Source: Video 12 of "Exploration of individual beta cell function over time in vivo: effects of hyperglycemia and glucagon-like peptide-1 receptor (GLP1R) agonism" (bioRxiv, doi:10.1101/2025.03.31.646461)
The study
The authors graft mouse pancreatic islets into the anterior chamber of the eye of host mice and image calcium in individual beta cells of the same islet over several days, in control hosts and in two models of type 2 diabetes.

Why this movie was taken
It is the second session (24 h after the first, "Day-1") for an islet in a Gck KI/+ host on regular chow, about 21 weeks after grafting. The host has one disrupted glucokinase allele and mild hyperglycemia; the donor islet does not carry this mutation. Beta cells express the calcium sensor GCaMP6f (green, brighter when calcium rises). Magenta is PA-mCherry, delivered by adenovirus and spontaneously fluorescent in some cells, used as landmarks to find the same plane again. Dark areas within the islet include blood vessels. Single confocal plane, anaesthetised mouse, acquired at about 3 frames per second; blurred frames were removed, so the clock may jump. The clock runs from 0 to about 699 s. Scale bar 25 µm.

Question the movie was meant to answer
Where and when does calcium change across the islet in this host, and how does activity in different regions relate in time?

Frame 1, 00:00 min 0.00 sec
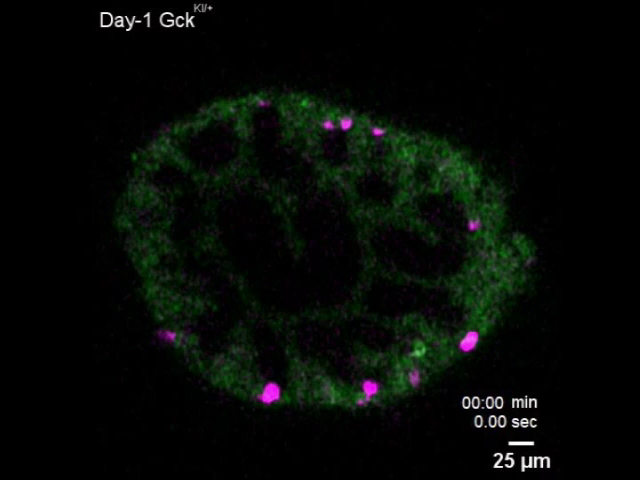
This grafted islet is a community of beta cells that turns blood glucose into insulin release, fed by host vessels that grew in after transplantation. Normally, glucokinase sets the rate of glucose metabolism; rising ATP closes KATP channels, the membrane depolarises, voltage-gated calcium channels open and calcium triggers insulin exocytosis. Gap junctions (connexin 36) couple neighbours, so in other islets calcium often rises as pulses or waves. Here the donor beta cells have normal glucokinase, so the movie probes how they behave in a mildly hyperglycemic host, and whether regions fire together, in sequence or independently.

At this moment most of the islet appears to be at low calcium: GCaMP6f is dim and fairly even through the thick peripheral tissue and the thin cords of cells between the dark spaces, many of which are probably vessels. One cell near the margin, between PA-mCherry landmark cells, stands out with a bright rim around a darker centre, as expected for a sensor kept out of the nucleus. It may have raised calcium on its own, or may simply hold more sensor or be unhealthy. A single frame cannot separate a pause between pulses from lasting quiescence, nor resting calcium from sensor level.

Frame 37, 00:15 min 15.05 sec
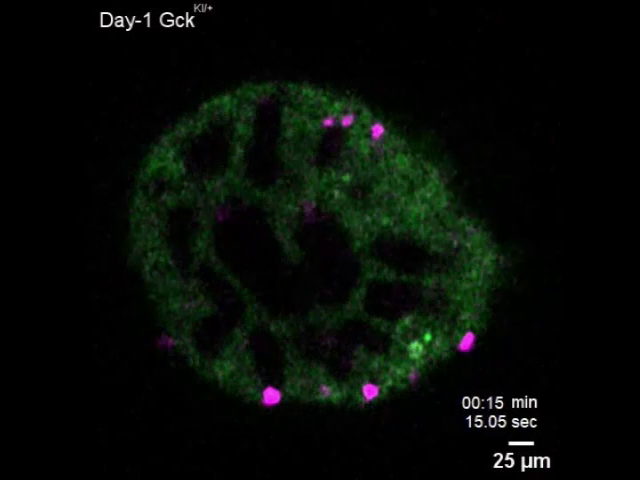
The islet stays in its low-calcium state for these 15 seconds: no pulse or wave sweeps the beta cells, and GCaMP6f remains dim in the marginal tissue and the inner cords alike. With donor glucokinase intact, this could simply be the silent phase between pulses, when enough KATP channels are open to hold the membrane below the threshold for calcium entry; 15 seconds is too short to call the islet inactive.

The rim-bright cell near the margin stays bright throughout, which argues against a single brief calcium spike and fits sustained calcium elevation, high sensor content or poor health. A small bright neighbour appears beside it by about 10 seconds and persists. It may be a second active cell, but the optical plane is also shifting: one marginal PA-mCherry cell disappears, faint ones appear inside, and some vessel-like spaces close. The fuller tissue on that flank is therefore probably different cells coming into view, not a regional calcium rise.

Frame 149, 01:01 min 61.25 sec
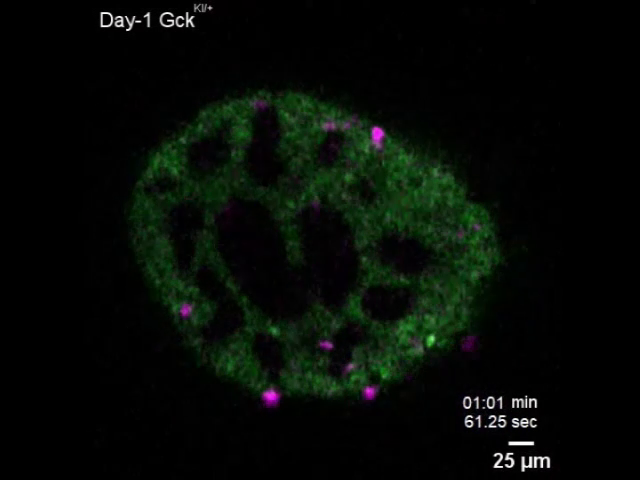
The beta cells stay collectively quiet for another 46 seconds. GCaMP6f remains dim in the margin and inner cords, with no region leading and none following. Repeated islet-wide pulses every 10 to 20 seconds would probably have shown by now, but islets elsewhere also oscillate over several minutes, so this may still be one long silent phase. In that phase open KATP channels would hold the membrane polarised, and gap junctions could let quiet neighbours restrain more excitable cells.

The two bright marginal cells do not reveal a calcium rhythm. Both vanish at about 39 seconds, just as the PA-mCherry landmarks and vessel-like spaces change, and return by 47 seconds when the earlier landmarks reappear. By 61 seconds the rim-bright cell is lost and its small neighbour is dimmer, again with different landmarks in view. Tissue movement through the optical plane explains this best, and probably also the neighbour's earlier appearance. Their brightness whenever in plane still fits sustained calcium, high sensor content or poor health.

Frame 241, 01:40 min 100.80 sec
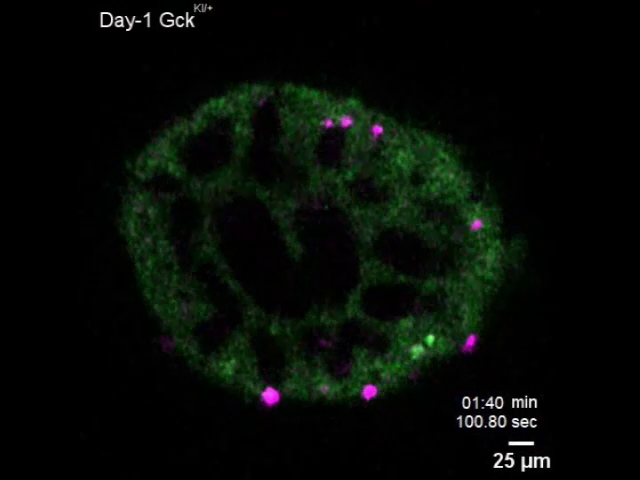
The beta cells remain collectively quiet, stretching the steady state to about 100 seconds. GCaMP6f stays dim and even in the margin and inner cords, with no rise that outlasts the flicker or spreads to neighbours. This silence is notable, because beta cells with intact glucokinase should sense the host's raised glucose and tend to close their KATP channels. They may be between slow, minutes-long oscillations, or the anaesthetic may be holding them back. A steady, intermediate calcium level is also possible, since without a pulse for comparison "dim" cannot be equated with resting calcium.

The small bright marginal cell is missing at about 67 and 94 seconds, when nearby PA-mCherry landmarks also fade, and bright at the times between. By 100 seconds its larger neighbour is visible again too, alongside returning landmarks. Both therefore probably keep a lasting high signal while moving through the plane, rather than oscillating. The fuller tissue on the opposite flank thins as vessel-like spaces reopen, again fitting movement rather than falling calcium.

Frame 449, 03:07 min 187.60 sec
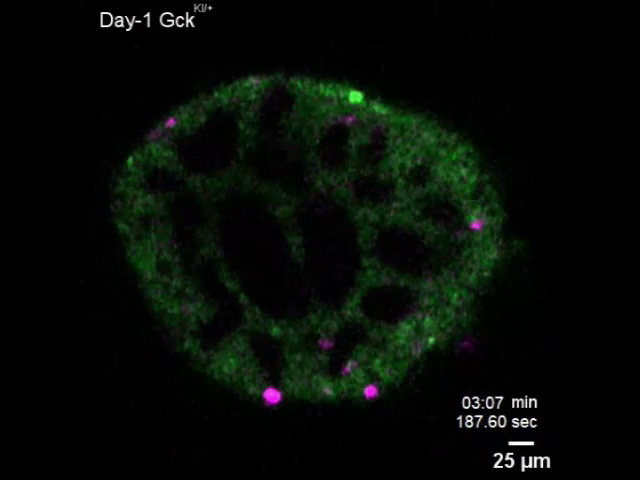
A single beta cell at the islet margin now breaks the silence with short, repeated calcium pulses. It brightens at about 106, 126, 153 (weakly) and 172 seconds, each time for roughly 6 to 10 seconds, and falls back to background in between; at 187 seconds it is rising again. The nearby PA-mCherry cells keep their places through both the pulses and most of the gaps, so GCaMP6f is probably reporting real calcium rises rather than tissue moving through the plane. Pulses about 20 seconds apart fit the fast oscillations of beta cells elsewhere, in which bursts of action potentials admit calcium and the membrane then repolarises. Repeated full recovery argues against calcium overload in a dying cell.

The rest of the islet does not follow. Weak coupling to this cell, or quiet neighbours too polarised to be recruited, could explain why it pulses almost alone.

In the older marginal pair, the larger cell is faint at 129 and 173 seconds despite steady landmarks, so my movement explanation may be incomplete: its calcium may also fluctuate.

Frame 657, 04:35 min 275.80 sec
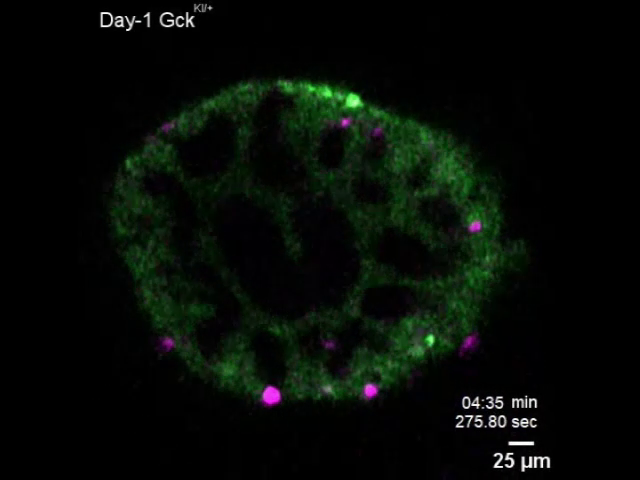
The marginal beta cell keeps pulsing and its neighbours now join it. It peaks at about 190, 217, 238 and 257 seconds and is high again at 276, so calcium rises about every 20 seconds and falls back between. The PA-mCherry cell beneath it stays in view through most peaks and troughs, so these are probably real calcium oscillations. A brief plane shift near 202 seconds falls between pulses.

Neighbours on both sides, within about 30 µm, brighten at 190 seconds, and the nearer ones join most later pulses within a second or two. That fits gap junctions carrying current into cells close to threshold, so one pulsing cell has become a small coupled patch. The rises are too close together here to name a leader.

The activity stays mostly local. A few cells on the margin beside the persistently bright pair brighten faintly at 272 to 275 seconds, close to the patch's own rise; one such event cannot show a link. The small bright cell of the pair persists without following the 20-second pulses, and the inner cords stay dim.

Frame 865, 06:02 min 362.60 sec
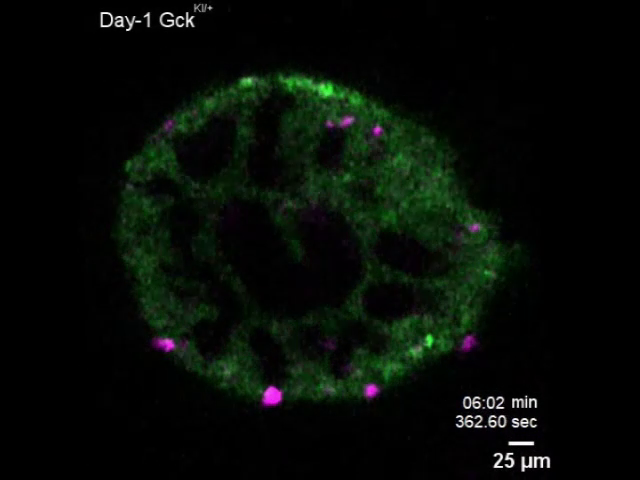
Calcium activity spreads to new sites: the first patch is no longer alone, and two other parts of the margin start to pulse. In the first patch a strip of neighbours stays high for much of 289 to 337 seconds, with faster peaks and dips on top, as if cells that keep one another depolarised now recover less fully between bursts.

A far margin, about 240 to 300 µm away, pulses at about 289, 305, 323 and 345 seconds. The margin beside the persistently bright pair and the flank next to it brighten at nearly the same times (about 286, 304, 323 and 343 seconds), with an extra rise near 312. Most PA-mCherry landmarks hold their places, so these are probably real calcium pulses. They usually match within a few seconds, which suggests these sites share a signal although tissue between them stays dim in this plane. The order is not fixed: the far margin rises first near 320 seconds, but slightly later near 340.

The first patch dips as the other margins peak at 341 to 346 seconds, then brightens at 348 to 350. That could be a wave arriving late or a separate rhythm. The small bright cell persists, and the inner cords show no matching rise.

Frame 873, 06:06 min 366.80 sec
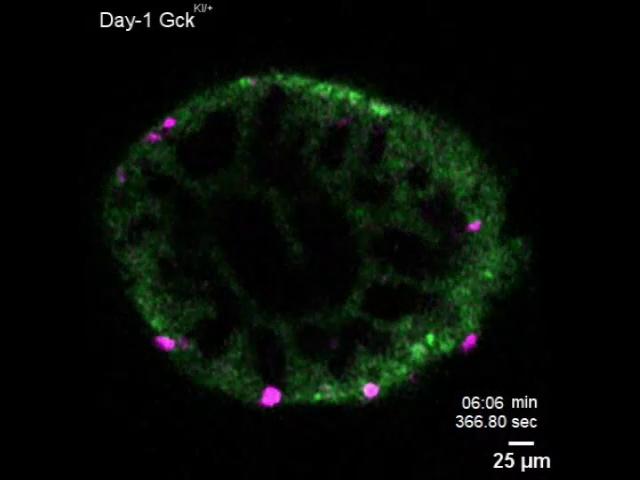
A new calcium pulse begins at several parts of the islet margin at once. From about 364 seconds beta cells beside the persistently bright pair and along the adjoining flank brighten together, reaching their peak by 365 to 367, and the far margin starts to rise by 366.8. This is the third or fourth time these sites have fired within a few seconds of one another, so they probably share excitation, perhaps through gap-junction paths outside this plane.

The first patch is also changing. One cell dominates at 362.6 seconds, the next strengthens by 364, and a third, about 58 µm from the first, grows steadily to 366.8 while the first weakens. Activity may be passing from cell to cell, but the first cells were already active, so this is weak evidence for a travelling wave. A spread of about 14 µm per second would be slower than the median 69 to 89 µm per second measured in pancreas slices (PMC3855743).

The tissue is displaced at 362.6 seconds and mostly back by 364, so the earliest change is uncertain. The rises after 364 occur in a nearly steady plane. The inner cords stay dim, and the small bright cell keeps its brightness.

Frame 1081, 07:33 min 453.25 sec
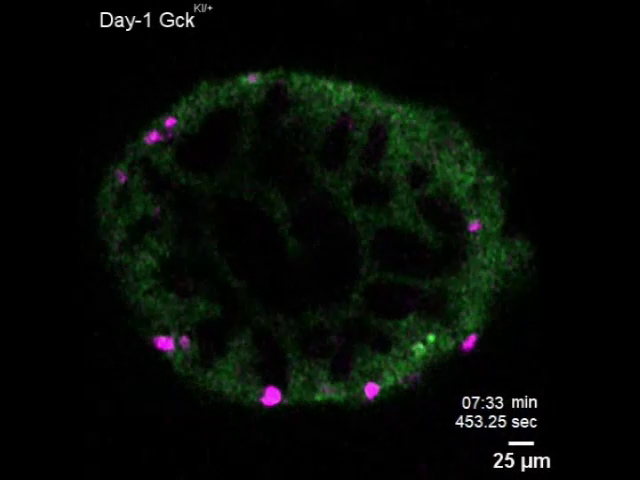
The main activity shifts from the first patch to the opposite side of the islet, where beta cells beside the persistently bright pair fire strong, repeated calcium pulses. They peak there and along the adjoining flank at about 382, 399 and 417 seconds, roughly 17 seconds apart; a pulse at 440 is strong beside the pair but barely reaches the flank. PA-mCherry landmarks hold nearly still through most rises, so these are probably real.

The pulses travel. Each tends to start beside the pair and reach flank cells about 100 µm away some 2 to 4 seconds later, roughly 25 to 50 µm per second, somewhat slower than typical waves in slices (PMC3855743). The far margin fires late in some of them, at 370, 402 and 420 seconds, but not near 382 or 440. This resembles the partial waves described in other eye-grafted islets (PMC8397709), where a spread starts at one site but fails to cross the islet.

The first patch joins once more at 397 to 405 seconds, then stays near background to 453. Reopened KATP channels could have repolarised it, although its neighbours across the islet keep firing. The small bright cell stays bright when in plane without following the pulses, and the inner cords remain dim.

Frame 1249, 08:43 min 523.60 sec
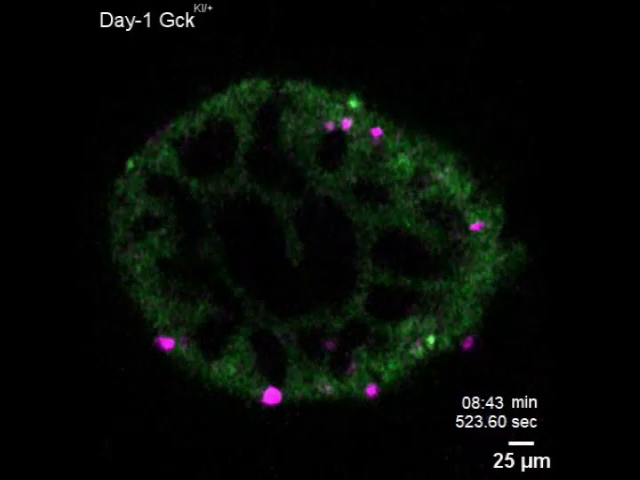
Activity now hands back from the far side of the islet to the first patch. The flank near the persistently bright pair pulses at about 457 seconds and again at 485, with slower spacing than before, and then falls quiet apart from a weak local rise beside the pair near 502 seconds. The far margin barely responds.

The first patch wakes after roughly 75 seconds near background. Its central cell brightens at 482 to 487 seconds, at the same time as the flank, and is lost by 488, when the tissue also shifts. It fires again alone at 518 to 524 seconds, still bright at 523.6 above three PA-mCherry cells. The shared rise at 485 could be a signal reaching both sides of the islet, or chance overlap of two rhythms; one event cannot decide. Most landmarks are stable as it develops, so calcium probably did rise at both sites.

The central cell repeatedly leads its own patch's return, as if it lies closest to the threshold for KATP closure and calcium entry, while neighbours stay more polarised. The small bright cell remains bright when in plane without a matching rhythm, and the inner cords are dim.

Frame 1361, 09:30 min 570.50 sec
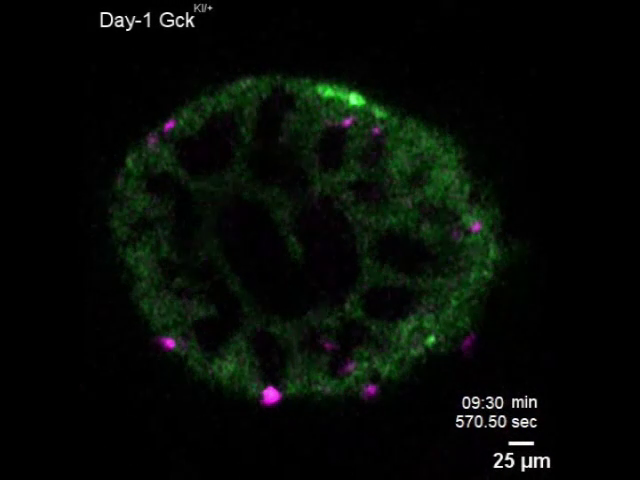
The first patch rebuilds its activity one pulse at a time. Its central beta cell brightens at about 534 and 548 seconds, then stays high with brief dips from about 559 to 570. Near-silence at 539 and dimness at 555 fall between pulses, with PA-mCherry landmarks still in view at both times, so they are probably true calcium falls. Pulses about 14 seconds apart, faster than the earlier 20, fit cells that spend less time repolarised as they are driven harder.

Recruitment grows in steps. Neighbours on one side brighten with the central cell at 548 seconds, one of them stays bright at 555 when the centre is dim, and by 566 to 570 neighbours on both sides, roughly 25 to 30 µm away, are active above nearly steady landmarks. Current passing through gap junctions into cells already near threshold could explain this, while the mismatch at 555 shows that coupling does not force lockstep.

The margin and flank beside the bright pair, which led the islet earlier, are now silent, so the two sides take turns rather than share one rhythm. The inner cords remain dim, and the small bright cell, somewhat weaker now, shows no matching rise.

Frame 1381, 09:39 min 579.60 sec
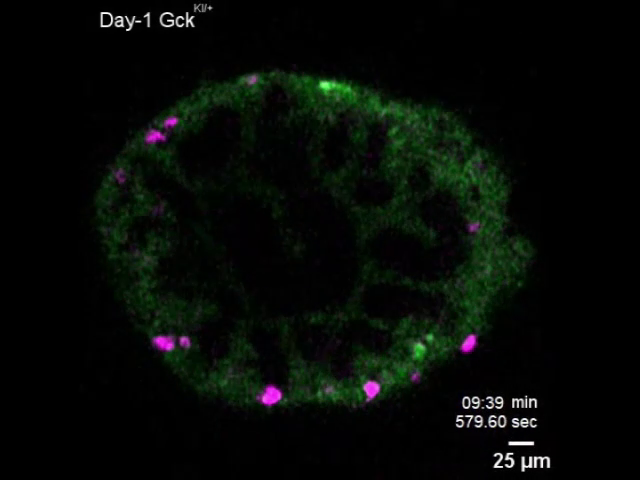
The active marginal patch stays on, but its strongest calcium signal moves from the central beta cell to a neighbour farther along the edge. The central cell is brightest at 570 seconds. Both cells dip together at about 572, then the neighbour recovers within two or three seconds while the central cell falls almost to background. The inner PA-mCherry landmark beneath them is still clear as this happens, so the central cell has probably repolarised while its neighbour depolarised again. A shared dip followed by a one-sided return suggests coupling strong enough to pass some current but too loose to lock their bursts together. From about 577 seconds the landmarks fade and are gone by 580, so the later appearance of the central cell is less certain.

On the margin of the persistently bright pair, the small cell dims at 572 and disappears at 578, each time as the adjacent outer landmark fades. At 580 its larger partner reappears with that landmark now strong, fitting persistently bright cells moving through the plane. No pulse appears there or in the inner cords, so activity remains local.

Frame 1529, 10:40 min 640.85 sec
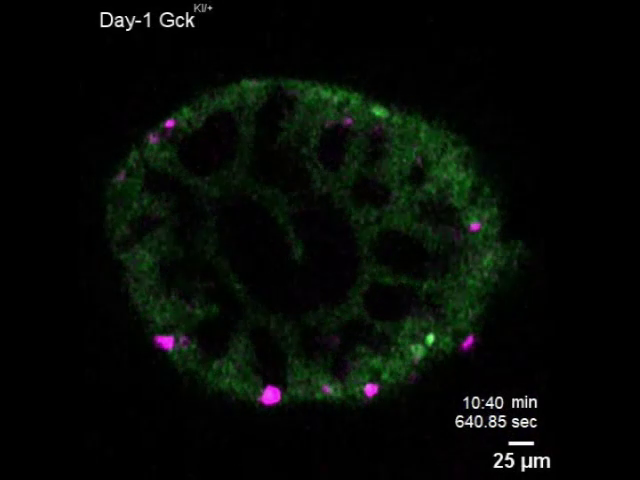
The first patch of beta cells fires as a group, then shuts off almost at once. One neighbour stays high for most of 580 to 616 seconds, while the central cell and one at the far end of the strip pulse on top, near 586, 594 and 607, dipping between. By 616 to 617 seconds all three fall within about a second or two, and by 621 they are close to background while the inner PA-mCherry landmark remains in view. GCaMP6f is therefore probably reporting a shared calcium fall. Near-joint shut-off suggests common repolarisation, perhaps with gap junctions spreading the return to rest as KATP channels reopen. The dimmer neighbours at 599 are less informative, because that landmark fades then.

The far-end cell, about 58 µm from the most sustained one, starts again alone at about 632 seconds and is still moderately bright at 641 above the same landmark. A cell that can fire without recruiting its neighbours fits loose coupling.

The small bright cell stays bright through the shut-off, the margins that pulsed earlier remain quiet, and the inner cords stay dim. For now this patch is the only site with clear pulses.

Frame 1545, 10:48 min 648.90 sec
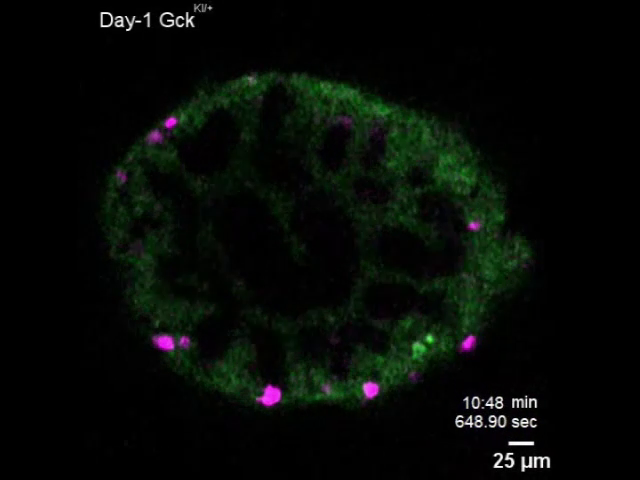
The lone beta cell at the far end of the marginal strip falls silent again, leaving the whole cluster near background. It holds its brightness until about 644 seconds, weakens by 646 and can no longer be picked out by 647 to 649, with no neighbour brightening before or after. If this is a calcium fall, the cell briefly reactivated alone and then repolarised, perhaps because its quiet neighbours drew off depolarising current through gap junctions. The evidence is modest: the inner PA-mCherry landmark beneath it becomes more diffuse, and tissue bulges into view on the nearby flank, so the cell may partly have left the plane.

The same slow shift probably explains the lower marginal pair, where the small cell weakens while its larger partner shows a clearer rim around a dark, probably nuclear, centre. Both still have high signal through the cluster's silence, and the inner cords show no calcium rise, so nothing here links the two sites.

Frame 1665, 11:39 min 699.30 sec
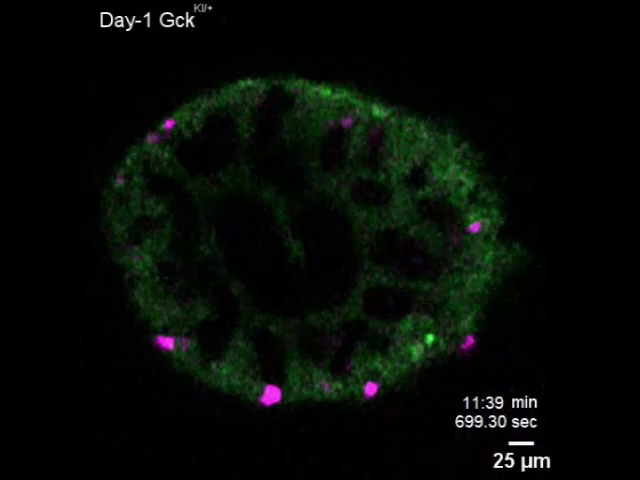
The first patch of beta cells reactivates together, so the silence at 649 seconds was brief. Calcium rises from about 653 to 656 seconds in at least three cells spanning roughly 58 µm; the central and far-end cells are clearly bright at 654, when the other is only starting, but one or two seconds is too close to name a leader. All stay high until about 670 and fall close together at 672 to 674, with a brief partial flicker near 677. Inner and opposite-margin PA-mCherry landmarks match well from 649 to 665, so this is probably a real, shared event. A nearly joint start and finish fits cells coupled tightly enough to share one burst, in contrast to the far-end cell's lone firing shortly before.

A few cells near the base of the opposite margin look brighter at about 680 seconds, but landmarks shift then, so this may not be calcium. By 699 the landmarks again resemble those at 665 and only weak spots remain in the patch.

The flank and far margin that pulsed in the middle of the movie stay quiet to the end, the small bright cell persists, and the inner cords remain dim. Activity has moved among marginal sites without becoming an islet-wide rhythm.

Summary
Beta cells convert glucose metabolism into insulin release: glucokinase sets metabolic rate, rising ATP closes KATP channels, and depolarisation admits calcium. Gap junctions let neighbours share this excitation. In this islet, with normal glucokinase in a mildly hyperglycemic host, calcium pulsed in several marginal patches, while the inner cords kept dim, even GCaMP6f and no pulse swept the whole section.

After about 100 s of quiet, one marginal cell began pulsing about every 20 s (106, 126, 153, 172 s), and neighbours joined from about 190 s. From about 270 to 290 s two other sites joined: the margin and flank beside a persistently bright pair, and a far margin. These pulsed repeatedly, most strongly at 343, 367, 382, 399 and 417 s. The far margin then fell quiet after 420 s, the flank after about 485 s. The first patch, silent from about 407 s apart from a rise at 485, resumed at 518 s, was active together until 617 s and again at 653–674 s. Probably these cells crossed the threshold for calcium entry repeatedly, while inner cells were not recruited. Insulin release was not measured.

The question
Largely answered for this plane. Calcium changes at the islet edge, in pulses of a few to about 15 s that recur every 14–30 s within active periods. Within the first patch, cells usually rise within a second or two of one another but can fire alone or swap dominance (572–577 s). Beside the bright pair, pulses often spread along the edge to flank cells about 100 µm away in 1–4 s, and the far margin follows the flank by about 2 s on average; these links are tighter than chance overlap. The order is not fixed: the far margin rose first near 320 s, and missed some pulses. The first patch shares some pulses with the others (about 370, 400 and 485 s) but has no reliable lag, so its rhythm looks mostly separate. The result is partial waves, not one islet-wide rhythm. In this study's control-host islet at the same session, the whole section, inner tissue included, brightens roughly every 40 s; that is one islet, so the host's effect cannot be judged from the pair. Tissue movement and a single plane leave the routes between sites unseen.

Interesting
1. Partial waves run along the margin and fail to enter the inner cords. In other islets, waves start at the periphery and their axis rotates over time (PMC11820133). Weak coupling inward, or less excitable inner cells, could stop them here. I am confident of the marginal pattern, not the cause. Volumetric imaging, connexin 36-deficient donor islets, a glucose challenge and a glucokinase activator would test this.

2. Leading activity moves from the first patch to the bright-pair margin and back over several minutes. In the session a day earlier the same islet brightened around much of its margin late in the recording, so the tissue can be recruited more widely. Slow metabolic change, blood flow, glucose drift or anaesthesia could shift the balance. Simultaneous glucose, flow and calcium recording would separate these.

3. The small cell of the pair stays bright whenever in plane, even while cells around it pulse, and a matching pair is bright in the same place a day earlier. That makes acute death unlikely; sustained calcium or high sensor content remain possible. A calcium-independent reference, the KATP opener diazoxide and later staining for hormones would distinguish these.

